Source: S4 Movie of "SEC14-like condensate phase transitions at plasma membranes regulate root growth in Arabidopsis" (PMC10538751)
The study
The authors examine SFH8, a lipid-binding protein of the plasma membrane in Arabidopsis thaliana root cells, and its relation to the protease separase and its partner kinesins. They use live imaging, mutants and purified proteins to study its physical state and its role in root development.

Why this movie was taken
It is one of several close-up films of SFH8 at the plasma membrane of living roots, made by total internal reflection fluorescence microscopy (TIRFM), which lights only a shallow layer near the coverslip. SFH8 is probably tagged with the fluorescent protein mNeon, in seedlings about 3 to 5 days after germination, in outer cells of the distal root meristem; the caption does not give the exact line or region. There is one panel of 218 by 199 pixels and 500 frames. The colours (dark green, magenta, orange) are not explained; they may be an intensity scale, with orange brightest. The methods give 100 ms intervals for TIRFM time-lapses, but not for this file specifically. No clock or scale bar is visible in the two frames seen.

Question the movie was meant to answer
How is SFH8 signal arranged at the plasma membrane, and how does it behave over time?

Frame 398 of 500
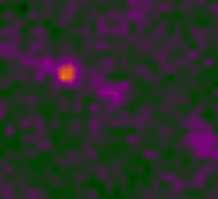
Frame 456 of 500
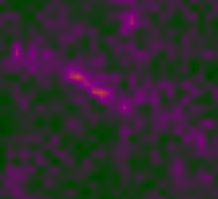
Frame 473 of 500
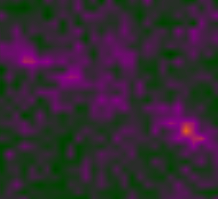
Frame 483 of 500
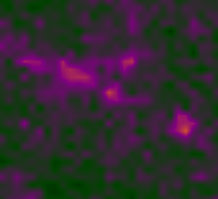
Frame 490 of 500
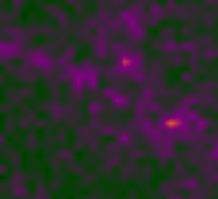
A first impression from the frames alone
SFH8 changes from a compact, dominant cluster into a long, thin, beaded line without rounding up. Seen in frames: at 398-400 the signal is mostly one bright main cluster with a weak neighbour and a far patch. By 414-428 a weak band runs past the main site, and by 471-500 spots of similar brightness lie along nearly the whole axis while the main cluster has lost more than half its signal. Bleaching cannot create signal at the extension or at the late far end. Inference: SFH8 may be converting from clusters to a filament-like state, or unloading from a cluster onto a line. A freely relaxing liquid droplet would be expected to round up, not thin into a line. Such a change would bear on how a lipid-binding protein alters its physical state at the membrane, possibly under separase control, which this movie does not test.

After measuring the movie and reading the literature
Beaded SFH8 line was there all along
In one film of one line of a root-cell membrane protein, a patchy beaded line is already there at the start; late on its brightest bead fades and its ends brighten, which does not show a cluster turning into a filament.

Missing tests first: one line in one movie, no raw frames, no membrane marker, no mutant, no FRAP of this line. Cause and mechanism are therefore untested.

SFH8 is a lipid-binding protein that the authors describe as forming liquid-like clusters, which become solid filaments when separase trims it. The first reader saw a bright cluster give way late in this film to a long beaded line, and suggested a live conversion or an unloading onto a line.

The late change is real in the pixels. Between frames 376-400 and 476-500 the main bead loses 48% while both ends brighten; its share of line signal drops from 0.35 to 0.20, lower than at any earlier time (minimum 0.27). A single bleaching factor cannot do this.

A conversion from a compact cluster is not what precedes it. Averaged frames show a patchy line from the beginning: in 3 of 3 windows of frames 1-75 signal covers 71-83% of the axis, and the main share in frames 1-25 (0.29) equals that at 401-450. The left stretch was present, vanished near 176-200, and returned. The main bead halved twice before, one of these including a depth dip, and recovered after that one. The gap beyond the neighbour does not fill. A synthetic conversion was readily detected by the same measures.

Several measurements go against a plain 'nothing changed' reading. The line was less even early (0.57-0.67) than late (0.85); the ends trend upward with time; the fitted width of the main bead shrinks from 9.1 to 7.3 px, although its half-height width hardly changes; the far bead moves. Main and far signals are anticorrelated (-0.54), so independent flicker is not shown. Against transfer, the neighbour, bridge and total all fall.

Depth also matters. At frames 189-199 main and neighbour fade and blur together, then return brighter. The late change is not blurred, but tilt could still dim the middle and brighten the ends. In S3, 10 of 16 listed fixed spots more than halve within 100 frames, so such fading is common.

The simplest reading is a beaded line present throughout with shifting brightness. The authors already caption the film as patches atop short filaments, 'beads on a string', and suggest S3 and S4 as possible intermediates; Fig 4F and 4G show beads on KIN7.3 lines and fixed sites that switch on and off. What remains is a time course of one line, with late evenness of unknown cause.

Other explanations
1. Live cluster-to-filament conversion: about 5%. FOR: late evenness unmatched earlier, upward trend at the ends, fitted sigma 9.1 to 7.3 px, the paper's general model. AGAINST: line already visible; left stretch came and went; gap does not fill; main spot about as long as wide in 19 of 20 windows by FWHM. Separase and cleavage not tested.

2. Unloading of the main bead along the line: about 10%. FOR: main against far r = -0.54 over 20 windows. AGAINST: neighbour and bridge, the nearest receivers, fall too; left stretch against main only r = -0.20; main-far lag curve is broad and negative (-0.44 to -0.59 from lags -10 to +40 frames), leaning to main leading but not resolved; total falls 5018 to 4639.

3. Focus, TIRF depth or membrane tilt: about 15% as main cause of the late change. FOR: at frames 189-199 main and neighbour fade together, turn diffuse (sigma 9.4 to 12.5 px), box signal falls from 142,000 to 84,000 and returns to 165,000 at 201-208; Methods restrict tracking to the time in one focal plane. AGAINST: late widths are narrower, not broader. A tilt is not excluded: both ends rise while the middle falls.

4. Bleaching and display: Methods state Fiji bleach correction and Gaussian blur; background median 87, then 84, then 87. One scale factor cannot alter the main share, but a nonlinear correction was not excluded, and absolute brightness is unreliable.

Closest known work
Nearest: PMC10538751 (source, opened in passages). Same protein, same film, same beads-on-a-string and 'intermediate phase' reading; it does not, in the parts seen, follow bead brightness over time. PMC6959270 (passages opened): TPX2 coats microtubules evenly and then beads up, possibly by Rayleigh instability; in vitro, and the opposite direction to the claim. PMC5401915, PMC10533390 and PMC8109789 (listings only): endocytic spots in plant TIRF; droplet-to-fibril ageing of purified proteins. LEFT AS NEW: only a measured time course of one line, with late evenness of unknown cause; no new state or mechanism. Searches were limited to titles and abstracts.

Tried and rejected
Lateral drift: main bead stays within 7 px. Frame repeats: none. Saturation: some clipped pixels, mainly frames 243-290. Off-axis strips: segment mean 0.6, sd 3.5, maximum 13.4, so left-stretch values of 12-17 in a single window are close to the largest off-axis value and only the higher late ones clear it well. Positive control: a synthetic spot spread into a line over real background moved evenness from 0.16 to 0.87 and main share from 0.86 to 0.11, so the measure can see a conversion. Lagged transfer: not resolved. S1 and S2 first mis-decoded, then read as grey. No scale bar and no confirmed interval for this file, so no micrometres or seconds are claimed.

